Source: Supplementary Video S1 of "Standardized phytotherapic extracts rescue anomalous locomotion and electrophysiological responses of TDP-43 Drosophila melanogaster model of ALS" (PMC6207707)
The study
The authors use a Drosophila model of amyotrophic lateral sclerosis in which TBPH, the fly homolog of TDP-43, is knocked down in motoneurons by RNAi driven by D42-GAL4. They test locomotion, sleep, flight-muscle electrophysiology and responses to volatile anaesthetics, with or without two plant extracts in the food.

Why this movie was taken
It is the behavioural record of an untreated TDP-43 knockdown adult (the paper used only males) given diethyl ether; companion movies show other genotypes, chloroform or extract-treated flies. It is a single view in ordinary colour video, with no fluorescent marker. One fly is in view; the curved bright edge at the left is not identified in the paper. There is no label, clock or scale bar. The file has 750 frames of 720 by 576 pixels. The frame interval, the ether dose and the time since exposure are not stated for this movie.

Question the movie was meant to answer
How does a TDP-43 knockdown fly behave after ether is given, and which parts of the body, if any, move?

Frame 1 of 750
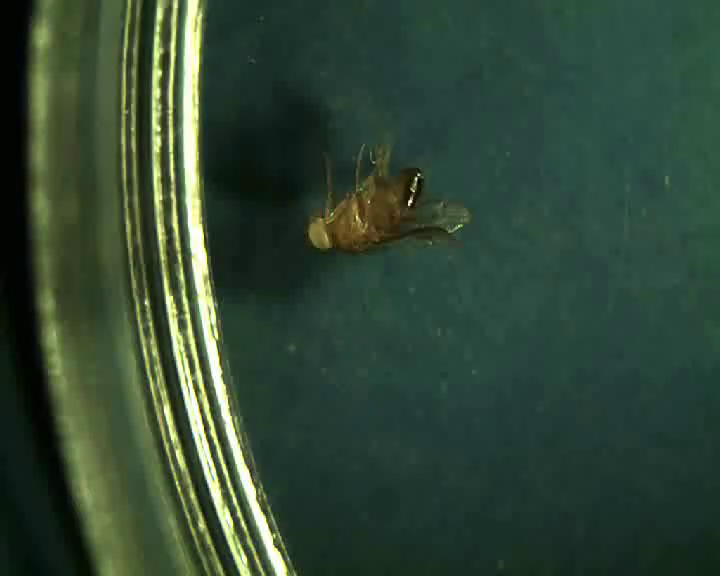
The movie follows an adult male fly whose motor system carries the lesion: D42-GAL4 drives RNAi against TBPH, the fly TDP-43, an RNA-binding protein, in motoneurons. Normally, circuits in the brain and thoracic nerve cord set posture and pattern leg movement, and motoneurons carry that output to muscle through glutamatergic synapses. In other fly work, loss of TBPH impairs locomotion, but where the fault lies is debated: some studies find disorganised neuromuscular synapses (PMC5789004), while larval recordings point to irregular, uncoordinated motor bursts more than to synaptic failure (PMC5692131). Diethyl ether acts broadly on ion channels and synapses and normally suppresses coordinated movement, so the test is whether this altered motor output falls silent or still fires under the drug.

The fly has already lost postural control: he lies on his back or side, with the legs raised off the floor and the wings trailing behind the body rather than supporting a righting attempt. The legs are held fairly straight and the dark-tipped abdomen, pigmented as in males, curls up toward the ventral side. An awake fly would normally right himself quickly, so the righting response is probably suppressed by ether, although motoneuron weakness could contribute. The extended legs might reflect residual muscle tone or just passive joint position. One still frame cannot show whether any part is moving, nor separate deep anaesthesia from death; movement in later frames would settle the latter.

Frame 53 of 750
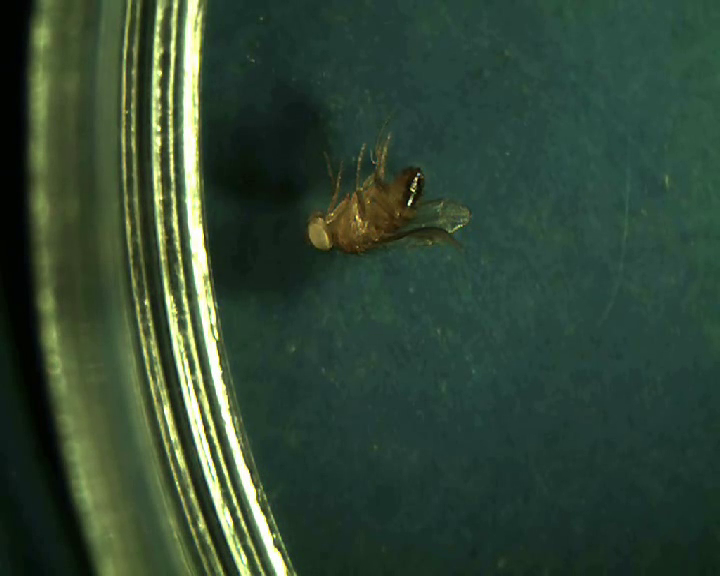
The fly is still producing some leg movement under ether, although his posture is not recovering. The two forelegs, which at first lay in line and looked like a single limb, part gradually until their tips stand clearly separate, and they stay apart. The head, thorax and curled abdomen hold their positions, and the middle and hind legs show no clear displacement; their sharper outlines probably reflect better image detail.

A slow, local shift like this probably means that a few foreleg motoneurons in the prothoracic part of the nerve cord still drive their muscles, so TBPH knockdown and ether together have not silenced every motor unit. It lacks the all-leg coordination of righting, as expected if ether suppresses the circuits that organise the legs more than the final output. Passive loss of muscle tone could also let one limb drift, so a single separation makes death less likely without excluding it. Repeated or reversing movements would argue for active contraction.

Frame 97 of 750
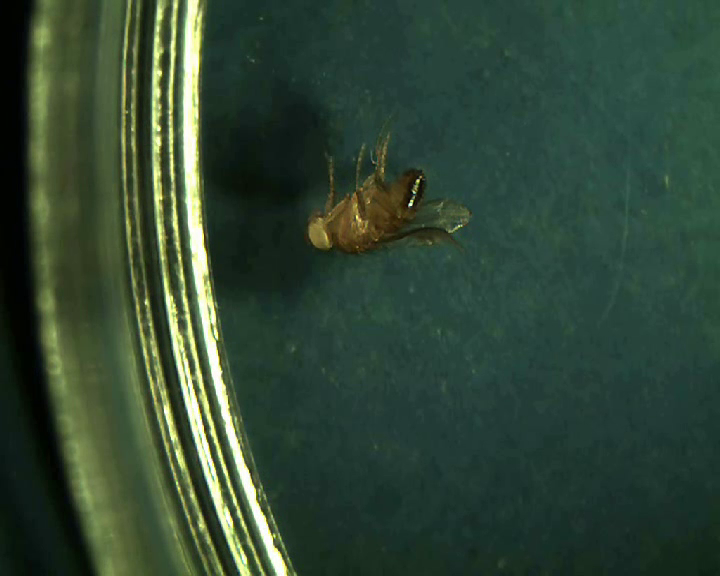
The fly has reversed his earlier foreleg movement. The foreleg nearer the middle legs swings headward until it lines up with its partner and the two again look almost like one limb. They stay apart for most of the interval and close only near its end, so the motion is a hold followed by a fairly abrupt shift, unlike a steady sag.

A return in the opposite direction favours active contraction over loss of tone and makes death unlikely. Probably a brief burst in a few prothoracic motoneurons moved the leg, or a muscle that had held it away relaxed and joint elasticity brought it back; video cannot separate these. Either way, some TBPH-depleted motor units apparently still work under ether. The output remains local: the head and wings stay put, the middle and hind legs and abdomen show at most marginal shifts, and no righting attempt follows, so coordination between legs still appears suppressed.

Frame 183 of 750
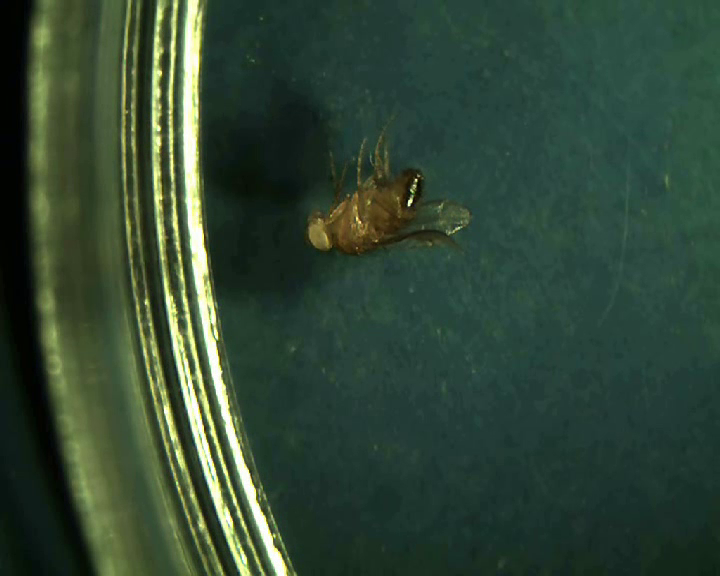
The fly's leg activity now recurs and spreads beyond the forelegs. The foreleg nearer the middle legs starts back tailward at once and reopens its V slowly, over some fifty frames, whereas its headward swing took a single step. Just after frame 147 a hind leg shifts tailward and the hind legs, which had nearly overlapped, begin to part. Around frames 177–183 the visible middle leg also turns at its base and reaches slightly farther out.

The slow foreleg return could be passive recoil or fading tone, so the quick swing before it remains the better evidence for active firing. Because the head and wings hold almost still, whole-body rolling is an unlikely cause of the new hind and middle leg movements. Motoneurons in all three thoracic segments of the nerve cord are therefore probably active, which widens the earlier view of a purely prothoracic output. The staggered timing and lack of any push against the floor suggest weakly coordinated discharge rather than righting. Lightening anaesthesia could release such activity, as could altered motoneuron excitability after TBPH loss; this movie alone cannot distinguish them.

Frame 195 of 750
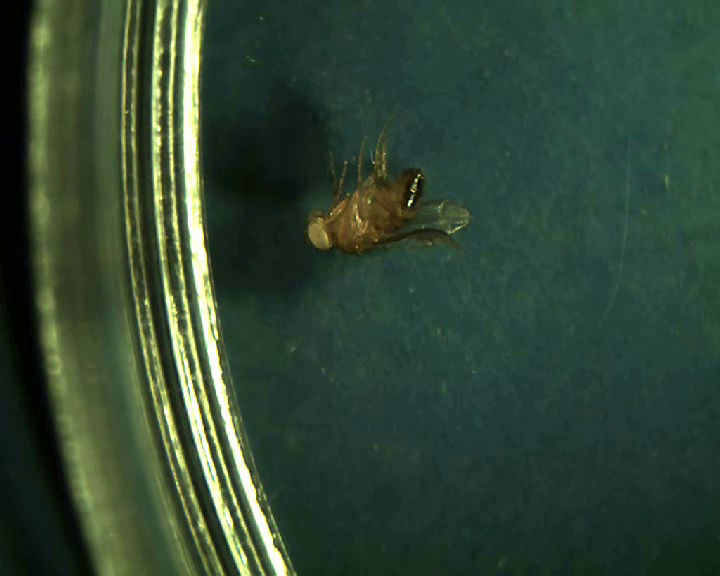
The fly's hind legs now reverse as the foreleg did before: having parted, they draw back together until their outer segments run almost side by side. The forelegs do not join in. Their V stays open with the tips in the same places; the apparent trailing end of the nearer one is at least partly a fixed speck beside its tip.

The return of the hind legs strengthens the case that metathoracic motor units are active too, since sagging would not readily bring the limbs back. Either a brief motoneuron burst or elastic recoil after one could produce it. The middle leg shows little further displacement, and the head, abdomen and wings hold still. Small movements confined to one pair of legs, with no push or roll, suggest that local motor output persists under ether while the circuits for righting remain suppressed.

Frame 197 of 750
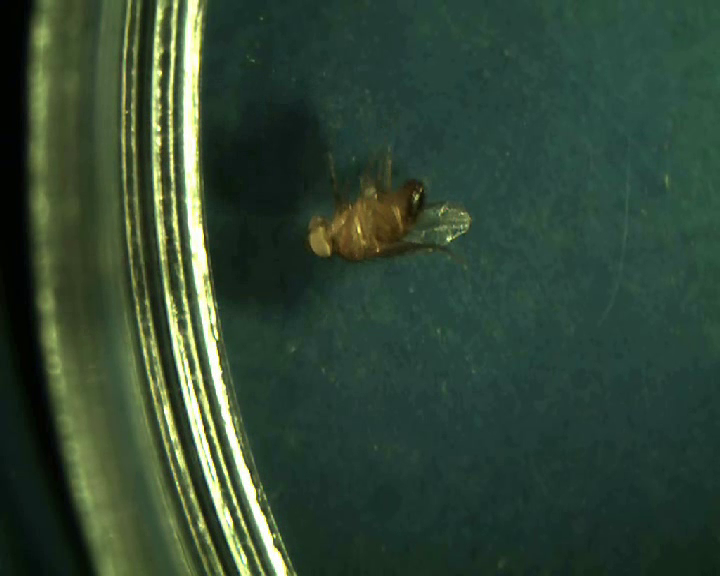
The fly's motor output abruptly becomes a whole-body jerk. Within a single frame step his head, thorax and abdomen shift together away from the side the legs point to, and new reflections along the flank and a changed abdominal outline suggest he also rolls slightly. The middle and hind legs look shorter and smeared, as if flexing or swinging toward the viewer, while the foremost foreleg stays extended. The dish edge and floor stay fixed, so the camera did not move.

Many motor units probably fired almost together, most likely leg motoneurons in several thoracic segments, with the reaction of the swinging legs or a push against the floor moving the body. Output is therefore no longer only local, as my earlier notes had it. TBPH-depleted motoneurons can apparently still drive forceful contraction under ether. He remains off his feet, so this looks more like a twitch than organised righting. Nothing here shows what triggered it, and a break in the recording could also produce so sudden a change.

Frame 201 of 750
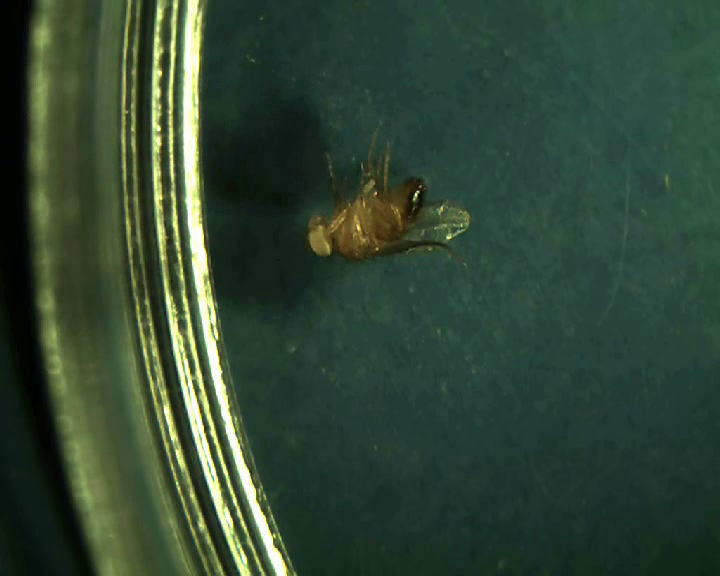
The fly's jerk is over almost as quickly as it began, and his body is already recoiling. Thrown about a tenth of a body length at the thorax, and farther at the abdomen, he has eased back by roughly a quarter at the abdominal tip and by less at the thorax and head. The foremost foreleg tips slightly headward.

The legs come back into view rearranged. The long, thin limb that already reached beyond the others before the jerk is sharp again, but now lies nearer the head, and the segment it rises from looks short and end-on. The middle leg that used to stand apart shows only a short outer part, so it has probably stayed flexed or turned toward the viewer. The hind legs again resolve as separate limbs.

A brief synchronous burst in leg motoneurons probably ended, leaving elastic recoil of cuticle, joints and wings to draw the body back, while some leg joints keep a new angle. No stepping or sustained push follows, so coordinated righting still looks suppressed under ether. The smear may partly be an image-coding effect, so the flexion is less certain than the displacement, and a recording break is not excluded.

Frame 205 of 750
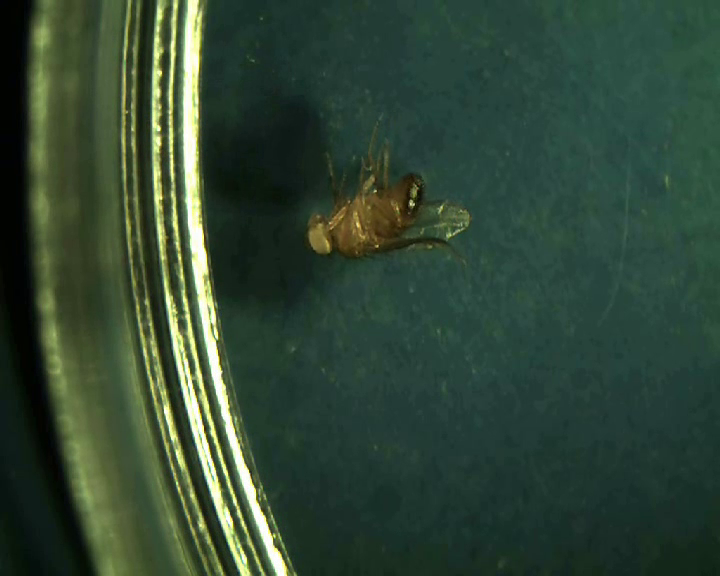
The fly is settling after the jerk, and the reversal of his displacement continues. Head, thorax and abdomen ease back toward the side the legs point to, the thorax having now recovered almost half of its shift. The abdomen moves most, lifting its dark tip, and the changed highlights along it suggest a slight further roll or tighter ventral curl. This is slower than the jerk and builds over several frames.

The second foreleg, a faint stub just after the jerk, now resolves as a separate limb behind the foremost one. It has probably re-extended, although sharper image detail may contribute. The middle leg that was left short also lengthens a little. The other legs mostly travel with the body and stay extended.

Muscle relaxation and elastic recoil of the cuticle and wings against the floor could explain this drift, as could weak residual firing in abdominal and leg motoneurons. No stepping or push follows, so righting still appears suppressed under ether.

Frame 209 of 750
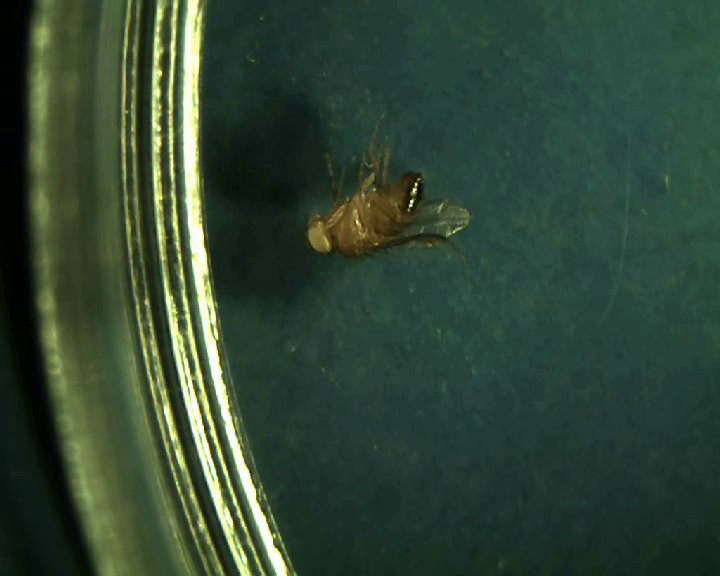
The fly is still settling, and the same slow movement continues without a new burst. The abdomen again moves most: its tip lifts slightly further toward the side the legs point to, and the highlight on its dark cuticle narrows step by step into a line, as expected if the abdomen keeps rolling or curling. The head and thorax ease the same way by much less, so the abdomen probably turns partly on its own rather than only riding with the body.

Weak tonic firing in abdominal motoneurons could produce this, but so could elastic recoil of the cuticle and wings. The gradual one-way course does not separate them. The hind legs shift slightly relative to the middle leg, probably carried largely by the body's roll, and the forelegs stay extended and apart. No leg flexes strongly, steps or pushes, so the forceful discharge has not recurred here and righting remains absent.

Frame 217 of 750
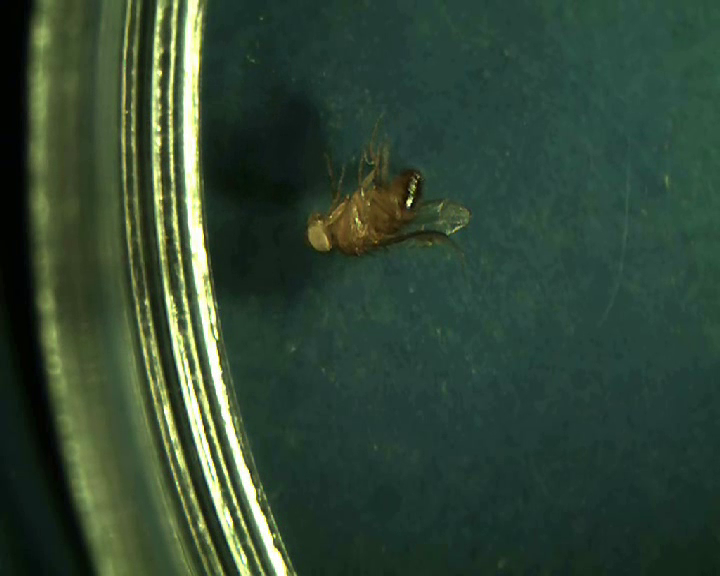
The fly's slow recovery from the jerk carries on with no new burst. His abdomen again leads, its tip easing a little further toward the side the legs point to, while the thorax and head follow by less. The abdominal highlight now broadens and breaks up instead of narrowing, so the cuticle is still changing its angle, but I leaned too much on the earlier narrowing as a sign of steady rolling.

The second foreleg now stands out as a longer, clearer limb meeting its partner in a V. It may have extended slightly under residual prothoracic motoneuron output, though the body's turn or better image detail could also reveal it. The middle and hind legs mostly ride along with the body.

Such small, one-way drift fits passive elastic settling at least as well as weak tonic firing. With no stepping or pushing, righting still appears suppressed.

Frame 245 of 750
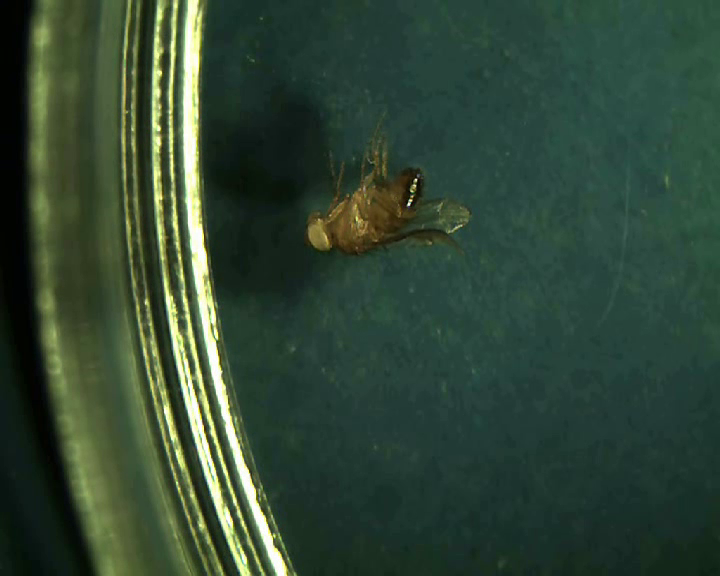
The fly makes no new whole-body burst over this longer interval, and the slow settling after the jerk has almost run out. Head, thorax, wings and abdominal tip ease together, each by about one hundredth of a body length, toward the side the legs point to. The broad segment at the base of the middle and hind legs looks a bit shorter, as a small residual roll would make it.

One small event interrupts the drift. Around frames 239–243 the foremost foreleg shifts tailward in a step, slightly narrowing the V, and the outer ends of the middle legs rearrange. This probably reflects a weak local discharge, although image coding may sharpen its onset.

The fading, shared drift favours passive elastic recoil of joints, cuticle and wings over sustained abdominal motoneuron firing, though weak tonic output holding the legs extended remains possible. The forceful discharge therefore looks like a discrete event followed by near silence, not the start of continuous struggling. No leg steps or pushes, so ether probably still suppresses righting.

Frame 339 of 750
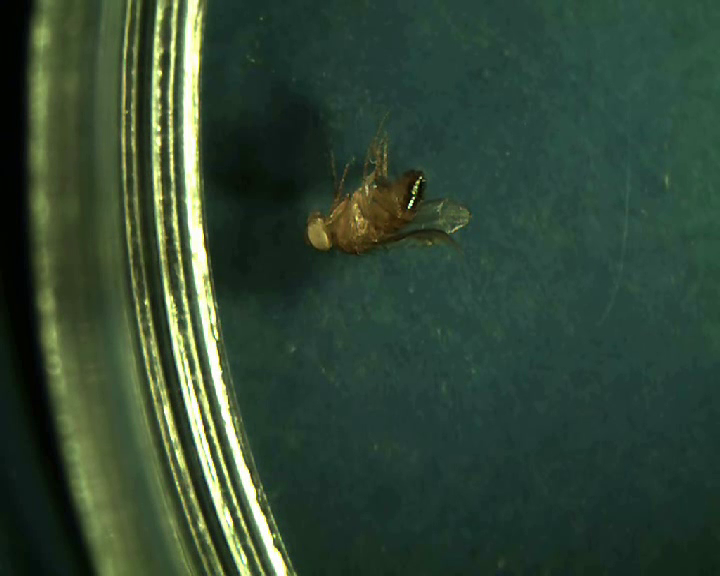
The fly makes small, local leg adjustments without a second whole-body jerk. From about frame 303 the foremost foreleg leans slightly headward and stays there, then at frames 333–335 it steps back while the second foreleg and a hind leg shift tailward in the same step, with only a trace of body movement. The second foreleg seems to gain a bent tip, but its end has merely come into line with a fixed speck. The middle leg closes up toward the hind legs over the interval, and the abdominal tip shifts slightly away from the side the legs point to, mostly between frames 300 and 320.

Several legs moving in one step fit a weak discharge shared by pro- and metathoracic motoneurons better than falling tone, which would be gradual. The abdominal shift came earlier and slowly, so it could be loss of tone, weak abdominal output or relaxation. Because it reverses the earlier settling, elastic recoil from the jerk alone does not explain it. Sparse motor output probably persists under ether, but no step or push suggests that righting is returning.

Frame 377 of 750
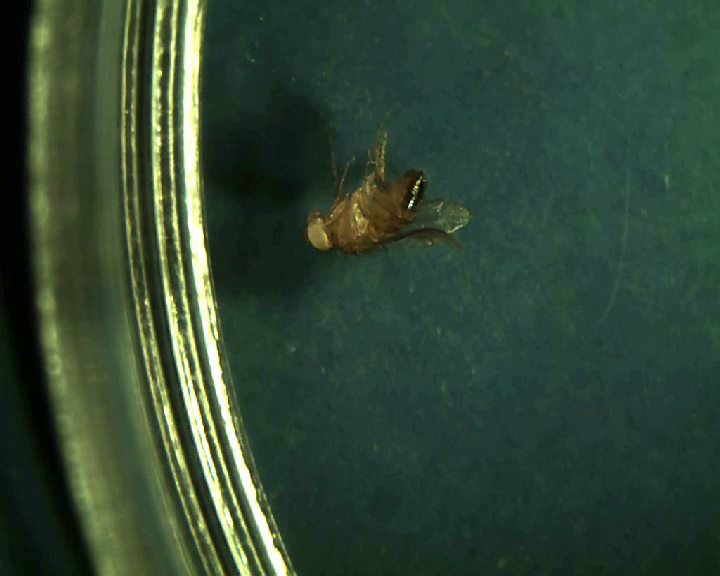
The fly is nearly quiet again: no new burst follows the small leg adjustments, and head, thorax, abdomen and wings hold their positions. The abdominal tip and its highlight end almost where they began, so the slight reversal I noted last time has not continued and is weak evidence for abdominal motoneuron activity.

The foremost foreleg leans slightly headward in mid-interval and is back by about frame 375, while its partner holds still. The middle and hind legs stay bunched; their outer segments look slightly rearranged, and bright reflections near their bases fade, as a small turn of those segments would cause. Weak, one-sided prothoracic output could move the foreleg out and back. Slow changes of tone could do the rest, and changing image detail may account for part of it.

The legs' steady extension does not require ongoing firing, since joint stiffness could maintain it. Motor output therefore looks intermittent, with quiet stretches between movements, and righting remains absent under ether.

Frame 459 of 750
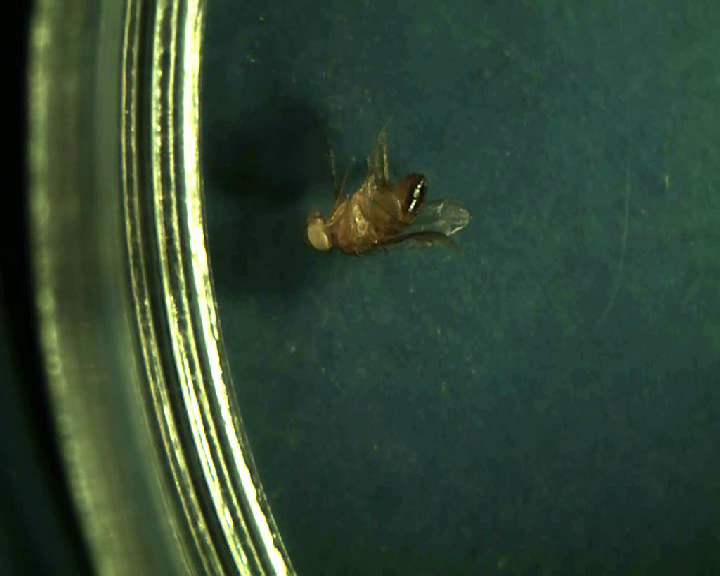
The fly breaks a quiet stretch twice. Around frames 423–431 the foremost foreleg blurs, disappears briefly, and reappears leaning far headward; it is back in its V by about frame 443. The second foreleg, the other legs and the body hold still. Then, in the last step before frame 459, the middle and hind legs rearrange, with one outer segment standing apart and the others blurred as if caught in motion, and head, thorax, abdomen and wings all begin to shift away from the side the legs point to, by one or two hundredths of a body length.

A single foreleg going out fast and returning more slowly fits a brief discharge of prothoracic motoneurons on one side, followed by relaxation or elastic return. The second event is different: legs of other segments and the whole body start together, so near-synchronous firing in meso- and metathoracic motoneurons is likely, with leg reaction moving the body. Some TBPH-depleted motor units thus probably still fire intermittently under ether, sometimes in one limb and sometimes in several segments. No stepping or righting accompanies either event.

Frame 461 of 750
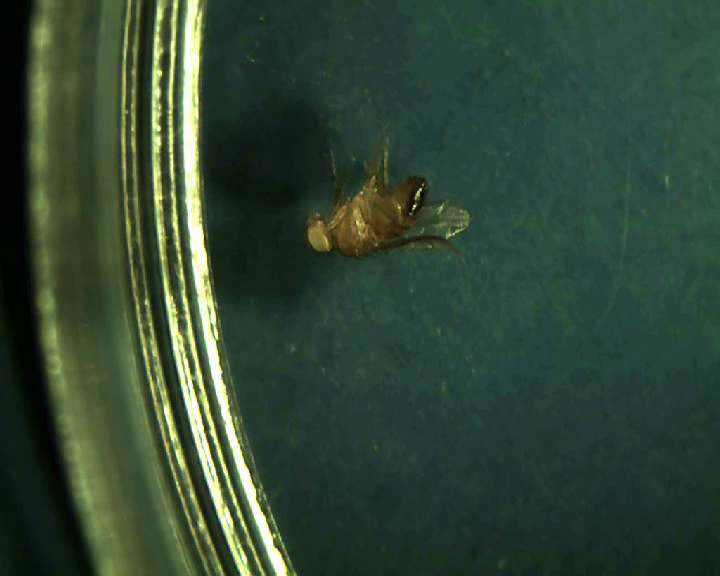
The fly's discharge is still building and now displaces the whole body. Within two frames the abdomen, thorax, head and near wing all move farther away from the side the legs point to, the abdomen most and the head and wing least, and the flank and abdominal highlights rearrange as if he rolls a little. He therefore turns about his front end while being carried bodily.

The legs change unevenly. The broad segment at the base of the middle legs looks steeper, one hind leg stands apart, and the outer ends of the others are blurred. The second foreleg grows faint and shifts with the body, while the foremost one stays extended; blur explains the fading at least as well as flexion does.

Near-simultaneous firing of motoneurons in several thoracic segments probably drives this, with leg reaction or floor contact moving the body. It resembles the first jerk in direction, in the abdomen leading, and in its abrupt onset, but the displacement is only about a third to a half as large. TBPH-depleted motor units apparently can discharge together again under ether, still without organised righting.

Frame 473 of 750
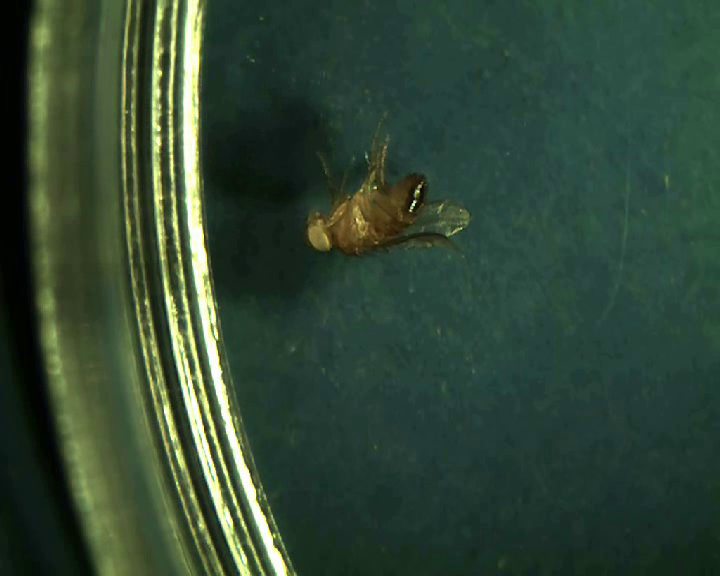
The fly's second discharge is over, and his body is recoiling as it did after the first. Abdomen, thorax and head ease back toward the side the legs point to over several frames, so that by frame 473 the thorax and abdomen have recovered about half of their shift, and the flank highlights move as if the roll partly reverses. The middle and hind legs resolve into closely paired, extended limbs, and the second foreleg starts to stand out again while riding back with the body.

The foremost foreleg behaves differently. It holds nearly still while the body settles, then swings headward within the last step or two, widening the V with its partner. This late, separate movement fits body recoil poorly and suggests a small discharge of prothoracic motoneurons on one side, or relaxation of a muscle that had held the leg. Under ether, broad near-synchronous output thus seems to give way to local activity, as around the first jerk, and still no stepping or righting follows.

